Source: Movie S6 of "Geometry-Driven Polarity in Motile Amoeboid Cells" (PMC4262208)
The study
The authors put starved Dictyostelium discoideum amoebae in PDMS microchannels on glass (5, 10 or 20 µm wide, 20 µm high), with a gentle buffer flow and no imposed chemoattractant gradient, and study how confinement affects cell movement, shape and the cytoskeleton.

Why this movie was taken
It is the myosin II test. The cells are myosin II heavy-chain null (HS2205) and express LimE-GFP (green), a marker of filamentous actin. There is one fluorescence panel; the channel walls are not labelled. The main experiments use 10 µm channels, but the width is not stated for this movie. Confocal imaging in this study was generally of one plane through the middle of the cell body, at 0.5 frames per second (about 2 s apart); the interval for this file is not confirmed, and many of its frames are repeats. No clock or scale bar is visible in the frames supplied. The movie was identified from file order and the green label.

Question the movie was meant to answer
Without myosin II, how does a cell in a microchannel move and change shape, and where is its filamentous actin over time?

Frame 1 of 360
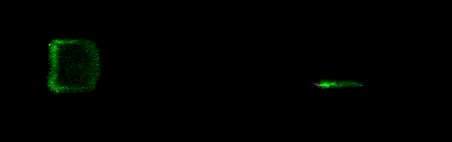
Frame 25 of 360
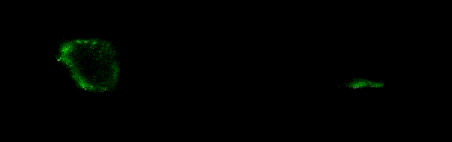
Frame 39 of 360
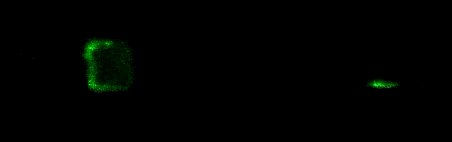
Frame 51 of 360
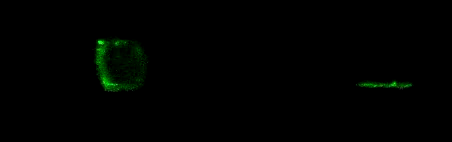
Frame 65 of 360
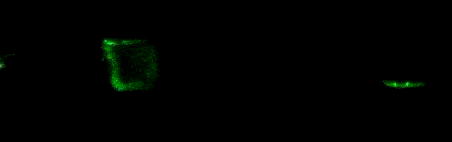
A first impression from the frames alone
Two very differently shaped cells keep their leading edges almost the same distance apart. Seen in frames: read by eye from the contact sheets, the front-to-front distance stays near five starting cell lengths and varies by only a few percent, although the thin cell stretches both ways, retracts a backward extension and shortens. Stationary LimE foci and remnants rule out whole-field drift. Inference: the two fronts may share a driver, such as buffer flow, a common guidance cue, or fluid pushed ahead by a plug that partly seals the channel (a piston effect). This weakens the earlier argument that staggered motion excludes flow. The third body shows no clear net advance, so adhesion would have to hold it against a shared drive. Equal intrinsic speeds could also be a coincidence.

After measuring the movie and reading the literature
Two crawling cells keep spacing without detectable step-by-step coupling
Two differently shaped amoebae in one channel kept their leading edges almost the same distance apart for a short stretch, but their stops and starts do not detectably match, so two separate cells that happen to have nearly equal steady speeds remain the simplest, though unproven, explanation.

In this recording two myosin II-null amoebae crawl the same way along one channel: a plug that spans it and, ahead, a thin cell on one wall. The first reader saw that their leading edges stay almost equally far apart. For this one pair that is correct. Over frames 1-93 the gap is 266 px with an SD of 1.8 px while each front advances about 82 px; overall speeds differ by 0.6%. Wall foci stay put and no frame is an exact repeat, so drift and duplication do not make it.

The cause could not be tested directly: there are no beads, no known flow direction, no cue imaging and no second myosin-null movie. What can be tested is whether the deviations from steady motion agree. They do not detectably. Displacements over 1-5 frames correlate at 0.01-0.07, position residuals at 0.22 (p = 0.25), and 19% of time-shifted controls are as tight after mean speeds are removed. The two halves of the plug's own front give 0.66-0.73, so the test can see coupling. The thin front stalls while the plug advances, then jumps; its rear even retreats. The centroid gap varies by 14 px. A tight mechanical lock is therefore not supported.

The evidence against my reading is that such closely equal mean speeds are not common. In three wild-type movies, 1 of 9 pairings of walkers from other channels or times matched within 2%, none within 0.6%, with a median mismatch of 15%; 6.3% of same-travel windows were as tight, though 8 of 9 pairings held at least one. Sliding the plug track in time was as tight in only 0.4% of long shifts, yet tighter at 15 frames. Smoothed velocities show r = 0.37 (p = 0.048 at zero lag; p = 0.20 over all lags). A weak or slow shared cue thus remains possible; I give it about 12%, and independent walkers about 75%.

One S1 walker on a single wall moves steadily with no plug seen behind it. The paper reports constant-speed walkers, no flow bias of direction, and cells that do not occlude the channel; Figs 1 and 4 show steady advance. Fig S2, the only myosin-null figure, shows one cell and no neighbour, and Fig S6 correlates corners within a cell.

What is left as new is small: one pair, chosen after the fact and followed for less than two channel widths, whose spacing the paper does not report.

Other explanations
1. Shared slow cue (chemical or other) that matches mean speed but not individual steps, about 12%. For: unusually close speed match; smoothed r=0.37; starved cells can signal by cAMP (established knowledge). Against: no gradient imposed; tracks of both directions occur in S1-S3. Untested: nothing here measures a cue.

2. Piston (fluid displaced by the plug carries or cues the thin cell), about 6%. For: same direction and mean speed. Against: no short-time correlation, opposed steps, thin rear moving backwards, centroid gap varying by 14 px; a one-wall walker needs no plug in 1 of 1 S1 case; authors say cells do not occlude the channel and exclude hydraulic effects. No flow measurement exists for this movie.

3. Buffer flow drives both, about 4%. For: a gentle flow existed. Against: about equal numbers of walkers move with and against it. The third body makes no steady advance in frames 112-140, but adhesion could hold it. Flow direction here is unknown.

4. Drift, repeats or tracking artefact, about 3%. Against: stationary wall foci, distinct frames, stable over thresholds 6-12.

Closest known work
PMC4262208 (source, opened; nearest): same system; constant-speed walkers, including a one-wall wild-type walker. Left as new: one thin, one-wall myosin-null cell whose front kept the speed of a plug for 93 frames; and the spacing measurement.
PMC7849737 (opened, passages): Dictyostelium in 2-5 µm channels tends to move at constant speed; myosin-null cells slower (3.9 ± 2 against 13.8 ± 5.8 µm/min); large cell-to-cell variability, which argues against exact matching being routine. Differs: cAMP gradient, tighter channels, no pair spacing in passages read.
PMC11495937 (opened, passages): fluid forces reverse tumour cells in tight, not moderate, confinement, and cells can stop flow in tight channels. Differs: imposed flow, tumour cells, no trailing-cell coupling in passages read.
PMC10499792 (opened, passages): velocities unify by synchronised actin waves in neighbouring endothelial cells. Differs: cells in contact.
Searches returned no obvious match on contact-free spacing; a limited search.

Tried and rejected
- My earlier claim that matched speeds are 'ordinary' in S1-S3 failed a proper count (1 of 9 pairings within 2%) and is withdrawn. It had leaned on selected pairs: S3 'before pass' against 'late' agree at 4.61 and 4.63, but the same cell after passing ran at 5.07.
- The first control pooled same-cell segments and a failed track (S2 L upper, residual 43 px; a check: 5% as tight). Removing them gave 6.3%.
- Phase-correlation registration gave erratic shifts; replaced by sharpness against velocity.
- Comparing the plug with its own later track is confounded by its speed changes (0.84 then 1.22 px/frame).
- Plug speed when the thin cell leaves: 0.92 over frames 1-90, 0.84 over 91-180; not interpretable as a step.

